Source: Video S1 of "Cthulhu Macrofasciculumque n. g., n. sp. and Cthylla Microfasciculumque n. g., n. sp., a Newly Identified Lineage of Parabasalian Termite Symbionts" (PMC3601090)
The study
The authors dissect the hindguts of lower termites, whose species they check by DNA barcoding, and describe small to intermediate-sized symbiotic flagellates by light microscopy, scanning electron microscopy and ribosomal RNA sequences.

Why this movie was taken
It is part of the basic description of one flagellate from the termite Prorhinotermes simplex (Florida, USA). Living, untreated cells from whole guts opened in Trager medium U are filmed by differential interference contrast (DIC) light microscopy. There is no stain or fluorescent marker; the blue is only the background colour, and light and dark shading is optical contrast. Single panel with black bars above and below. The first and last frames differ in the cell's position and orientation, and the file may join more than one clip or cell. No clock, label or scale bar is seen in these two frames. The paper gives 30 frames per second for its video stills; many frames in this file are repeats, so true timing is uncertain.

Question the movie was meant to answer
What is the overall body plan of the living cell, and how do its flagella and cell body move?

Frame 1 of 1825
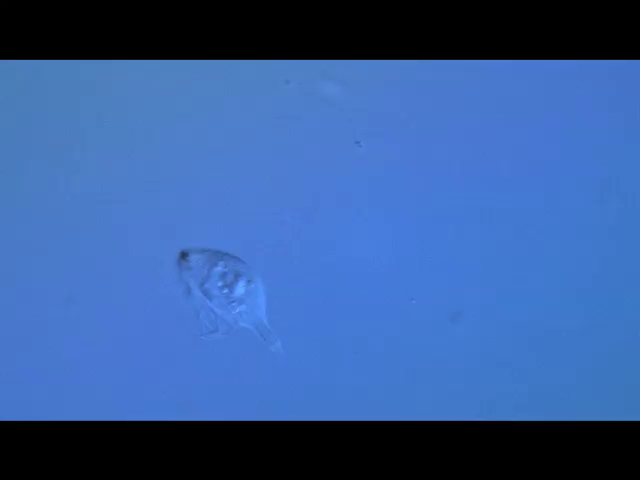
This is a living parabasalian flagellate from the hindgut of *Prorhinotermes simplex*, a swimming cell from an oxygen-poor community that, in lower termites, helps digest wood. In parabasalids generally, flagella arise from basal bodies at the anterior end, near the nucleus and the parabasal fibres that carry the Golgi. A microtubule rod, the axostyle, runs back from there as an internal skeleton and often protrudes behind. Dynein-driven sliding of flagellar microtubules bends the flagella, and hydrogenosomes rather than classical mitochondria help supply ATP [PMC13071381].

Here the cell shows clear front-to-back polarity. Its body is a teardrop that narrows at one end into a stiff-looking tail, most likely the axostyle projecting in a sheath of cytoplasm. The blunt opposite end, where the fine strands converge, is the apex. A compact dark patch lies on it; one frame cannot tell whether that is the flagellar insertion area, overlapping flagella or a particle resting on the cell. Refractile inclusions fill the middle; they could be food vacuoles, ingested particles or bacteria, and DIC cannot say which. Fine strands sweep from the apex back along one flank and end in a loose fold beside the rear of the body. I read them as flagella held together as a bundle, although their number cannot be counted.

The intact outline suggests a healthy cell, but one frame cannot show beating. The movie will test whether the flagella move together or independently, and whether the body itself bends.

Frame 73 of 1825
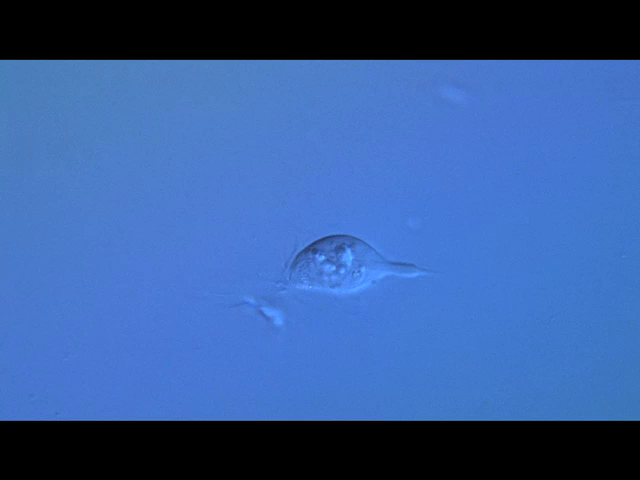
The flagellate is beating its anterior flagella largely as a group, in a regular cycle. They reach ahead of the apex as a long, nearly parallel tuft, spread and curl round the front, lie back along one flank, then reach forward again. This happens about three and a half times by frame 73, once every 20 frames or so (about 0.7 s at the nominal 30 frames per second). The sweep back takes most of the cycle, while the return to a forward tuft is over within about 4 to 8 frames. Dynein-driven bending, probably coordinated by closely packed basal bodies and fluid coupling, would produce such group motion. The strands splay as each sweep begins, so the grouping is not rigid.

A loose particle near the flagella swings forward and back with the tuft, either carried by flow or stuck to it. The dark patch at the apex returns when this particle lies over the front, so it belongs to the particle; the striated apex from which the flagella emerge marks the insertion area better.

The body rocks with each beat, its apex tilting toward and away from the swept flank. It stays near one place in view, but a free speck drifts from front to rear past it by about a body length in one beat, so the cell is probably swimming flagella-first while followed, or facing a flow.

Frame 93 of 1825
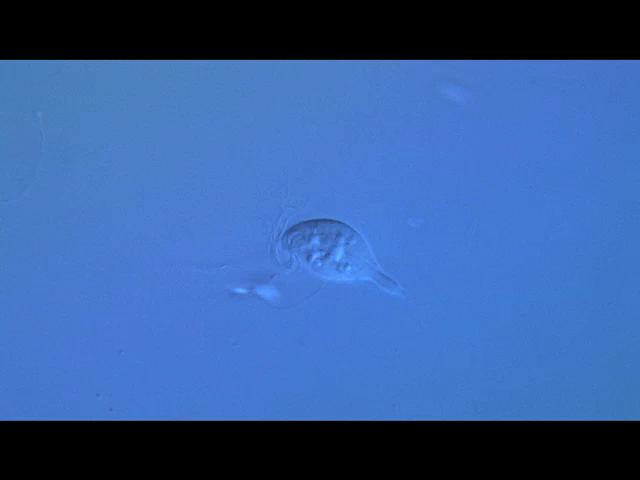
The flagellate goes through one beat cycle, and its order is now clear. The flagella curl around the blunt front and lie back along the flank, straighten into a tuft reaching well ahead, then bend sharply near their bases while their outer parts still point forward. By frame 93 most are hooked around the apex again. A bend that appears first at the base and later involves more of the flagellum fits dynein-driven bends travelling toward the tip. The flagella are not in strict unison: some splay off while others stay straight.

During the return near frame 81 the flagella leave the flank as a narrow fold just ahead of the apex, so they are drawn forward close to the body before straightening.

The apex tapers when the tuft reaches forward and rounds up when it curls, so the front may be pliable, though rolling could contribute; the inclusions also change arrangement. The tail now shows a parallel-edged core, strengthening the axostyle reading.

The cell keeps its place in view, but small free specks drift slowly rearward past it, by about a third of a body length, as expected if it swims flagella-first; only dirt in the optics holds still. The nearby particle turns but stays close, and a thin filament arcs beneath it toward the cell: possibly a separate trailing flagellum, or a tether.

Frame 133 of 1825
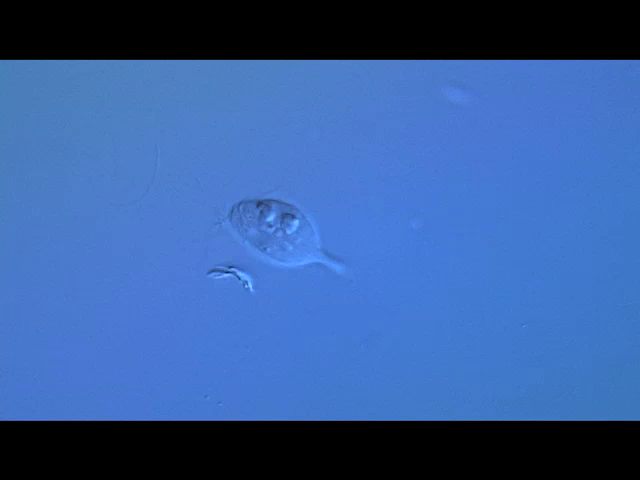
The flagellate is swimming flagella-first, by something like a breaststroke. The tuft straightens ahead of the cell, bends, and is swept back, and the cycle repeats at the same pace as before. Each sweep throws the body forward, while re-extension gives a stall or slight backslip. The sweep back is therefore the power stroke and the forward reach the recovery. At this scale viscosity leaves almost no coasting, so net progress requires the two strokes to differ in drag. Here the difference can be seen: during recovery the flagella come forward as a narrow fold close to the apex, as near frame 117, whereas they are splayed widely as they sweep.

Small particles and a loose filament drift steadily rearward past the cell, so it gains over a body length on them, although a flow could add to this.

The body again tapers during reach and rounds during the sweep. Its inclusions switch between the same two arrangements, suggesting rocking about the long axis or focus change rather than streaming. The tail remains rod-like, consistent with the axostyle. The nearby particle travels with the cell, favouring a tether or entanglement.

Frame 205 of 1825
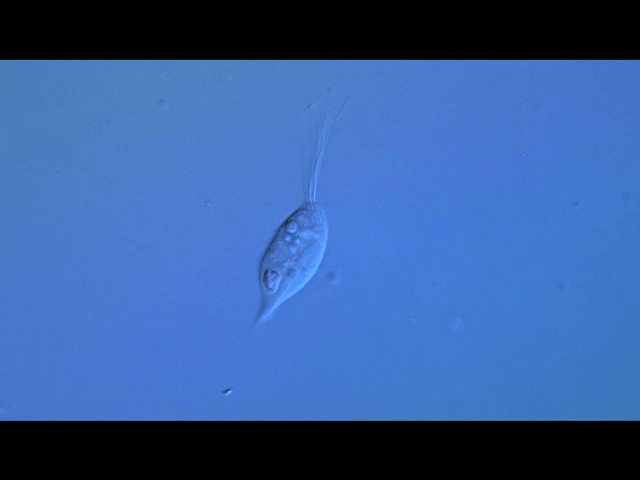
The movie has cut to another clip by frame 145, possibly of a different cell: the body is slimmer, the companion particle is gone and the inclusions are rearranged. This flagellate shows the same body plan, with a faint straight line running through the rear cytoplasm into the tail, as an axostyle would.

Its flagella lie back along one flank at least three times, with forward reaches between, and always along the same flank. Midway through a sweep they divide around the apex, some bent across to the opposite side, before gathering on the usual flank. By frame 193 part of the group points forward while the rest arches across the apex, and by frame 201 all have gathered into a straight tuft nearly a body length long. The bundle is therefore temporary, and groups of flagella can be in different bend phases. Dynein-driven bending with loose coupling at the bases probably explains this.

The body pivots around its middle, with apex and tail swinging oppositely: the apex veers away from the flank as the flagella sweep back and partly returns as they re-extend. Small vesicles and a large posterior inclusion, perhaps a food vacuole, largely keep their order. Particles drift past steadily, so flow or stage motion cannot be separated from swimming.

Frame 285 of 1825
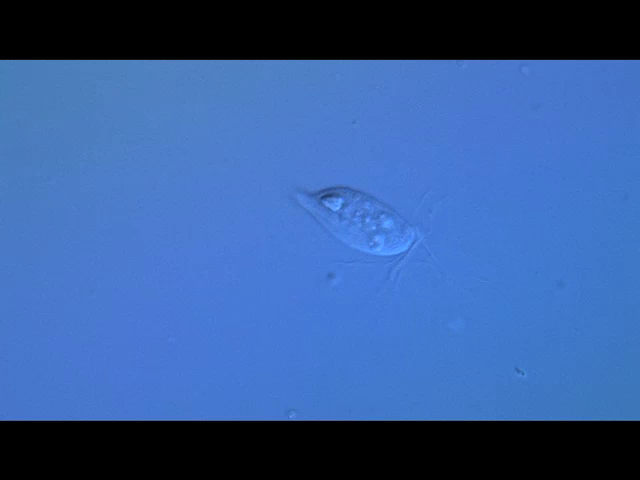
The flagellate is turning rather than cruising: its anterior end swings through roughly a right angle, in steps with two partial reversals. The flagella spread to both sides of the apex, splay forward, then lie back along one flank, and by then the cell has veered away from that flank. This is what an asymmetric pull would produce, because viscosity stops rotation almost as soon as force stops.

They re-extend and close into one tight strand, then fan apart again. By frame 285 several point in different directions, so bundling is probably transient coupling through the fluid. Their common base often lies slightly to one side of the blunt front, which may make the pull uneven.

The large posterior inclusion stays on the same side, so the turn is mainly in plane with little rolling. Particles drift together sideways to the cell, then from tail toward apex, opposite to what flagella-first swimming would give; flow or shear probably dominates displacement here.

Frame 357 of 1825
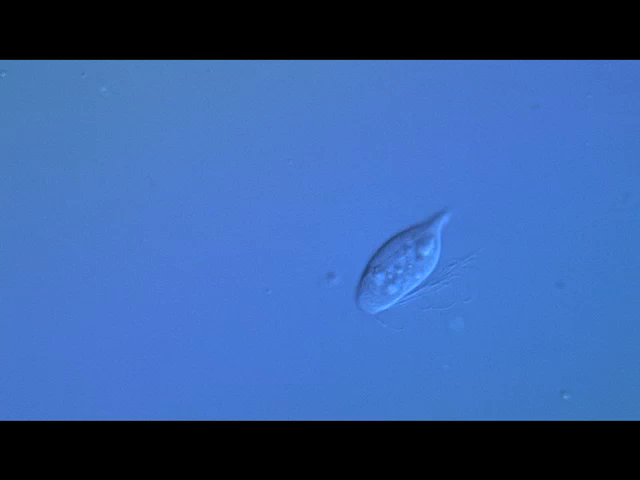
The flagellate continues its turn in the same direction, swinging its anterior end through another right angle or slightly more, one stroke at a time. Its flagella sweep back along the same flank four times. Each sweep turns the apex away from that flank, and after each of the first three the body swings back part of the way as the flagella re-extend into a forward tuft and splay. The last sweep, ending at frame 357, is the largest step. The turn is therefore the sum of power strokes that rotate the cell more than recovery undoes, as expected when viscosity stops rotation as soon as force stops.

The inclusions alternate between two arrangements in step with tuft and sweep, so I correct "little rolling": the cell probably rocks about its long axis each beat. The large posterior inclusion keeps its flank, which argues against full rotation.

The front also deforms with the beat: the apex narrows and a small pale bulge appears beside the flagellar base, on the flank the flagella sweep toward, during the forward reach, then disappears. This may be pliable cytoplasm or a looped flagellum.

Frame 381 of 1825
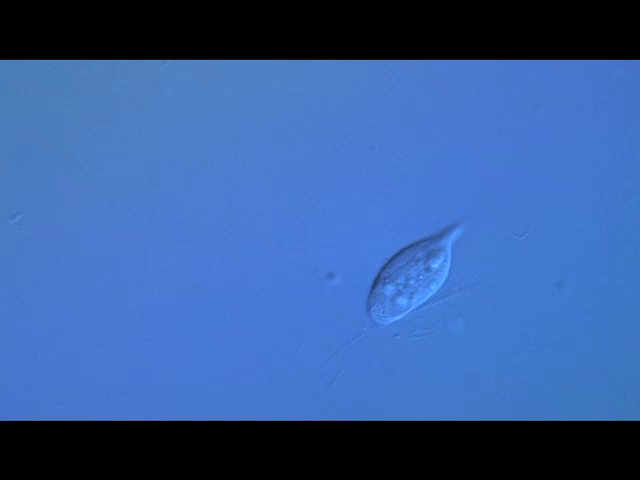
The flagellate completes about one beat without extending its turn. Its flagella leave the flank, close into a tight forward tuft, and then the outer parts splay while the inner parts are still held together. By frame 381 they have separated, with some still reaching forward and others directed back along the flank. The group therefore bundles tightly at full reach and loses phase as it bends, as expected if fluid and closely spaced bases couple the flagella only loosely.

The body tilts as the flagella leave the flank and swings back as the tuft opens and bends, ending near its starting angle. Each stroke thus turns the cell, but here the two nearly cancel.

One thin, straight filament points rearward along the flank while the tuft reaches forward. This strengthens the case for a separate trailing flagellum; many parabasalids have such a recurrent flagellum, though a straggler from the bundle remains possible. The apex again draws out, with a lobe beside the tuft base, then rounds up, favouring a pliable front.

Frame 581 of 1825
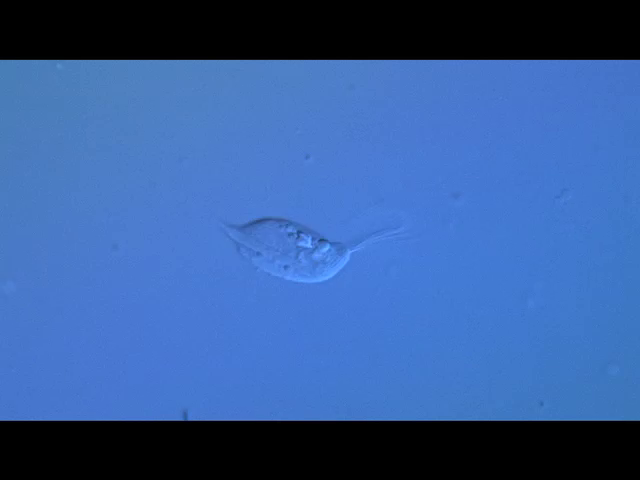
The flagellate resumes its turn and swings its anterior end through nearly two thirds of a circle, always in the same overall sense. Its flagella reach forward and then lie back along the same flank some nine times, and the cell veers away from that flank. The turning comes in two bouts, one soon after the start and a larger one from about frame 501. Between them, from about frame 425, several full beats leave the heading almost unchanged, because recovery swings the apex back about as far as the sweep turned it. A consistently one-sided power stroke, probably set by where the flagella insert, best explains the turning, while the balance between sweep and recovery decides how much of each turn is kept.

A long straight line runs from the tail well forward through the cytoplasm and keeps its shape through the turn, which strengthens the axostyle reading. The apex again draws out when the tuft extends and is blunt when the flagella lie back. Near frame 433 a few thin strands still trail beside the tail while the tuft points forward.

By frame 581 the movie has almost certainly cut to another clip, probably another cell, because the fixed spots in the optics are gone. This cell carries angular, refractile inclusions nearer its front, possibly ingested wood fragments. Its flagella leave a small pointed apex as a compact stalk and fan apart farther out: the same body plan.

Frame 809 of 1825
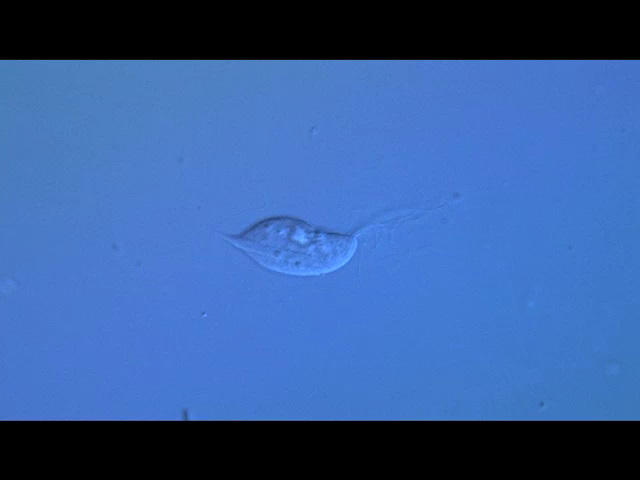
The flagellate beats vigorously and regularly but rocks in place instead of turning like the previous cell. It completes about eleven sweeps, one every 20 to 22 frames (about 0.7 s at the nominal frame rate), all ending along the same flank. The apex tilts away from that flank as the flagella lie back and returns as they reach forward. One stroke, near frame 649, tilts the whole body much farther, and several beats bring it back. Midway through many sweeps some flagella point ahead while others arch to the opposite side of the apex, before all gather on the usual flank. The stroke is thus one-sided here too; what differs is that recovery undoes nearly all of its rotation.

The body pivots about its middle while different particles come and go around it. A thin, hooked filament beside the tail can be followed to the tail tip between frames 641 and 661, and it shifts with the tail. I see no link to the flagellar bases, so it is more likely a strand stuck to the tail, perhaps a tether holding the cell, than a recurrent flagellum.

In some beats the pointed apex is drawn out into a short finger beside the flagellar bases as the sweep begins, then folds away. It looks continuous with the cytoplasm, but a looped bundle base could mimic it. The straight axostyle line persists and the inclusions keep their order, arguing against streaming.

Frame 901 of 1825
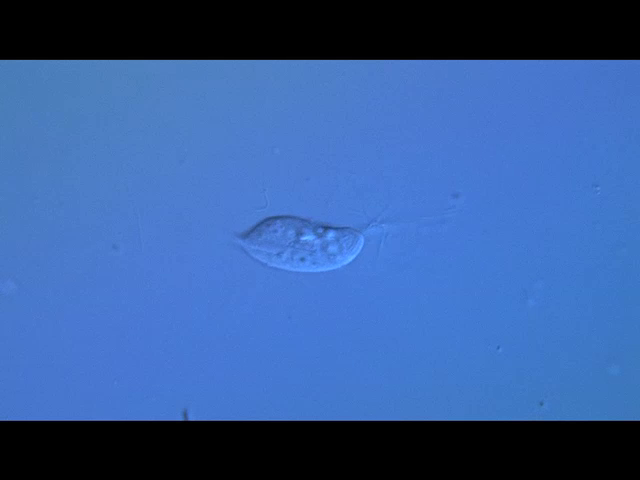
The flagellate completes four more sweeps to the same flank without turning. The flagella reach ahead as a splayed tuft, lie back along the flank while the apex tilts away, re-extend into a tight strand, and then repeat the sweep. By frame 901 they project forward again, splaying close to their bases. Each tilt is undone by the next forward reach, so recovery reverses most of the power stroke's rotation.

Particles on both sides of the cell drift from tail toward apex at similar speeds, covering over two body lengths while the cell barely shifts. Swimming flagella-first would send them the other way, so this is probably bulk flow past a lightly held cell.

The hooked filament changes curvature but keeps its place beside the tail tip against the flow, as a strand tethering the tail to the glass would. In two of the beats the apex is again drawn out into a finger beside the flagellar bases, curls over as the sweep proceeds and is gone once the flagella lie back, so the front probably deforms under the pull of the stroke. Inclusions keep their order.

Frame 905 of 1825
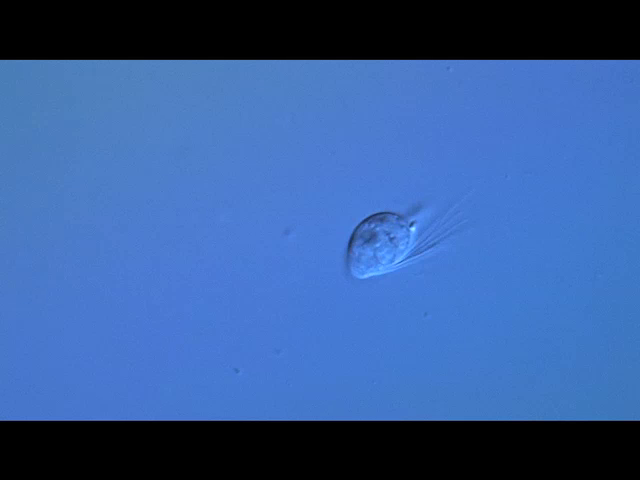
The movie has almost certainly cut to a fourth clip, probably another cell: within a few frames the body, its inclusions and the surrounding particles are all different, so this is not a contraction of the previous flagellate. This cell looks shorter and rounder, but a blurred projection at one end, probably the tail with its axostyle, lies out of focus. The body is therefore probably tilted, and foreshortening could explain part of its plumpness.

Its flagella lie along one flank from near the opposite, blunt end, which I take as the apex, and fan out past the tail. This matches the swept-back position seen before. At least four strands can be separated, and they appear longer than the body is in this view. They converge toward the apex and spread distally, as flagella with clustered bases would.

A pale rounded body near that flank could be a vacuole or the nucleus. The dark granule beside the tail may be an inclusion or an attached particle. No beat can yet be judged in this cell.

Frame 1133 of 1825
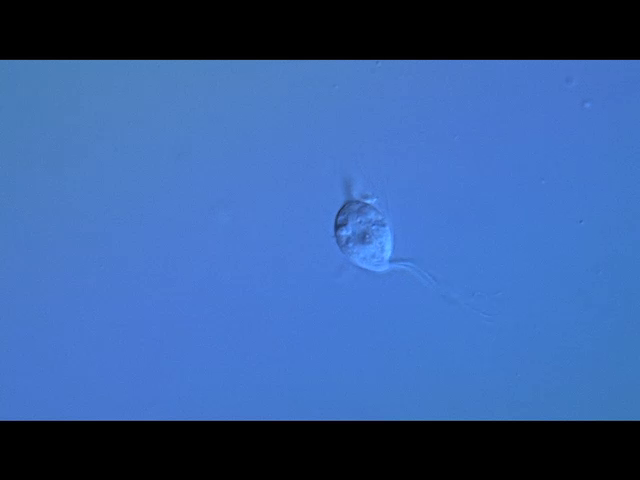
The flagellate is turning in the plane of view, its apex swinging through roughly three-quarters of a circle while its body stays nearly in place, and it does so in steps locked to the beat. It makes five sweeps by frame 1133, one about every 39 frames (about 1.3 s at the nominal frame rate). In each, the forward bundle bends at its base and is swept back, and the apex turns some 70 to 100 degrees away from that flank. The flagella then lie against the body for about 12 to 16 frames while the cell hardly turns. As they re-extend, the apex swings back by about 20 to 35 degrees. The pause, which earlier cells largely lacked, accounts for most of the slower rhythm. By frame 1095 the flagella leave just beside a pointed tip rather than from its centre, so off-axis insertion probably provides the leverage.

Recovery is folded: the bases reach forward first and draw the outer parts after them in a hairpin near the apex, which would lower drag compared with the sweep. At full reach, as near frames 969, 1053 and 1089, several fine strands still trail along the swept flank past the tail. More than one strand trails, so a single recurrent flagellum cannot account for them all; some may lag in phase.

The tail sharpens during recovery and blurs during the sweep, so the cell also tilts or rolls each beat. The dark granule turns with the cell but lies outside its outline in places, so it is probably an attached particle.

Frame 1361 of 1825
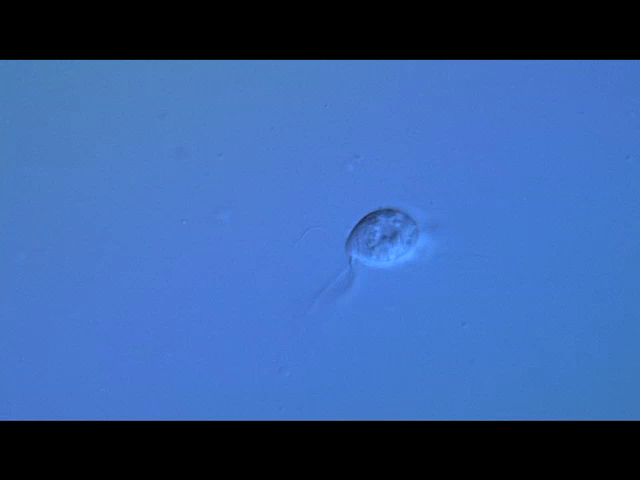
The flagellate keeps circling in place, swinging its apex through another one and a quarter turns in the same sense, always away from the flank its flagella occupy. Six complete sweeps build this turn, at the same pace of about one every 39 frames, and a seventh is starting by frame 1361. Each sweep turns the apex by roughly a quarter circle. The flagella then lie back for a while, and the next forward reach swings the apex back by about a third of that or less. This reversal resembles that of the previous cell but is too small to cancel the stroke. Off-axis insertion and a lopsided stroke would give such steady net rotation.

Recovery again runs through a hairpin beside the apex, clearest near frames 1233 and 1309: the bases already point forward while the outer parts still lie back. Fine strands trail beside the tail at full forward reach and remain there after the hairpin has straightened. A set of flagella apart from the anterior tuft is possible, but its origin stays hidden.

A round, clear body, probably a vacuole or the nucleus, comes into focus whenever the flagella lie back, and gives way to a darker central disc when the tuft points forward. This beat-locked change means the cell rolls or tilts with each stroke. The granule follows the posterior end, so it is probably stuck there.

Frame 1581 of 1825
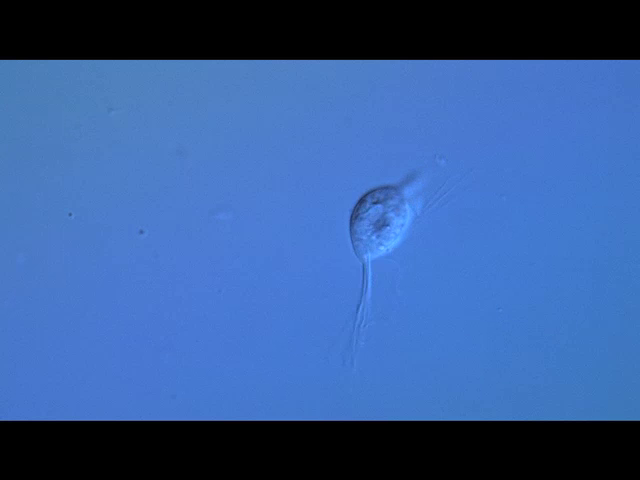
The flagellate keeps circling in the same sense, its apex swinging through most of another full turn while the body stays nearly in place. Six more beats drive it, still one every 35 to 40 frames. In every one the tuft bends at its base, sweeps back to lie along the same flank, rests there, and then unfolds forward through a hairpin beside the apex, as just before frame 1581. The cell turns away from that flank with each sweep and gives a little back with each recovery. This persistence fits off-axis insertion with an uneven stroke.

The bundle stays tight near its base and spreads farther out, as clustered flagella would if fluid coupling held them together only loosely.

Fine strands lie beside the tail, again on the flagellar flank, while the bundle points forward; by frame 1581 they look like two or three parallel lines. They are seen in beat after beat, which weakens my suggestion of phase-lagging stragglers and favours a separate rear-directed set, although attachment is hidden and DIC edges or frame blending could multiply one strand.

The tail and granule travel with the posterior end. The clear round body again shows mainly while the flagella lie back, so the cell keeps tilting or rolling in step with the beat.

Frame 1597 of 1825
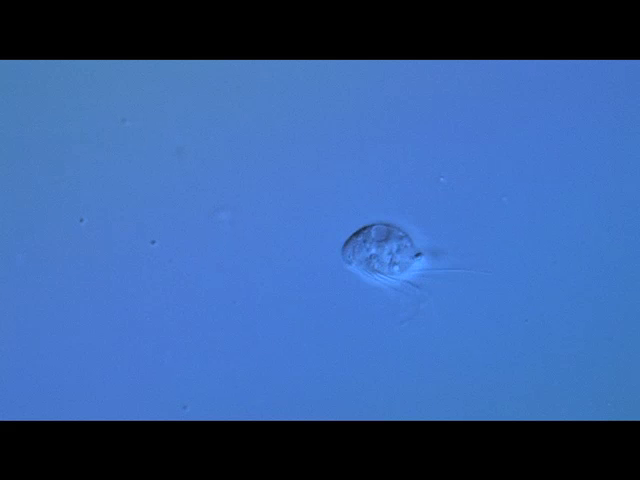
The flagellate shows one power stroke in close detail. The tight forward tuft first splays at its ends. The flagella then bend near their bases and sweep back along the usual flank, and by frame 1597 they lie against the body. Their outer parts still point the old way well into the sweep, as expected if dynein-driven bends start at the base and viscous drag delays the tips.

The apex swings away from that flank by about 60 degrees, mostly during the sweep and hardly at all while the tuft splays. The cell also gains roughly a quarter of a body length on nearby particles, so the stroke both turns and pulls it. The clear rounded body and the granule sharpen meanwhile, so the cell probably rolls or tilts too.

Fine strands lie beside the tail before the sweep, and at least one extends straight past it while swept flagella remain curved. This further favours one or more separate rear-directed flagella, though their origin stays hidden.

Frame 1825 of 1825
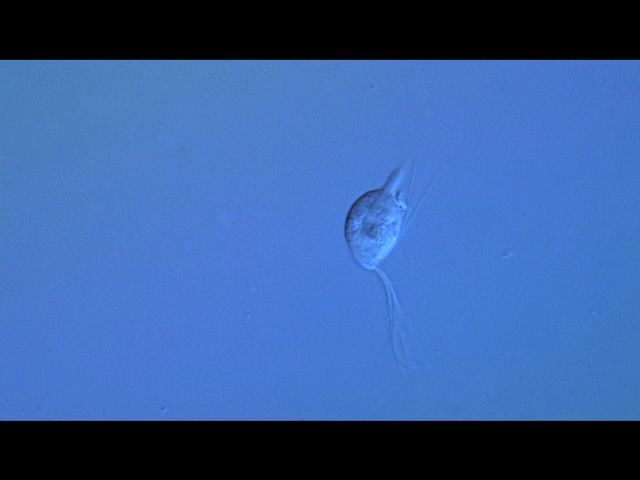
The flagellate circles about three-quarters of a turn in the same sense as before, away from its flagellar flank, in five more sweeps at its usual pace, each followed by a rest against the flank and a small reversal on recovery. Its two flagellar groups can now be told apart. The last recovery ends with the bundle unfolding through a hairpin near frame 1817. As the anterior bundle then reaches forward on a stalk-like base and fans out distally, about three fine strands remain directed rearward along that flank. A single recurrent flagellum therefore cannot explain them. Several rear-directed flagella, or a subgroup of the anterior flagella held back, could; their bases remain hidden.

The tail sharpens into a tapered spike each time the flagella re-extend, as an axostyle within cytoplasm would appear, and the body then looks more elongated; both fade during the sweep. This supports a beat-locked tilt with foreshortening over a real change of shape. The granule sits outside the tail base, so it is probably attached. The cell thus ends with the teardrop body plan of the earlier clips.

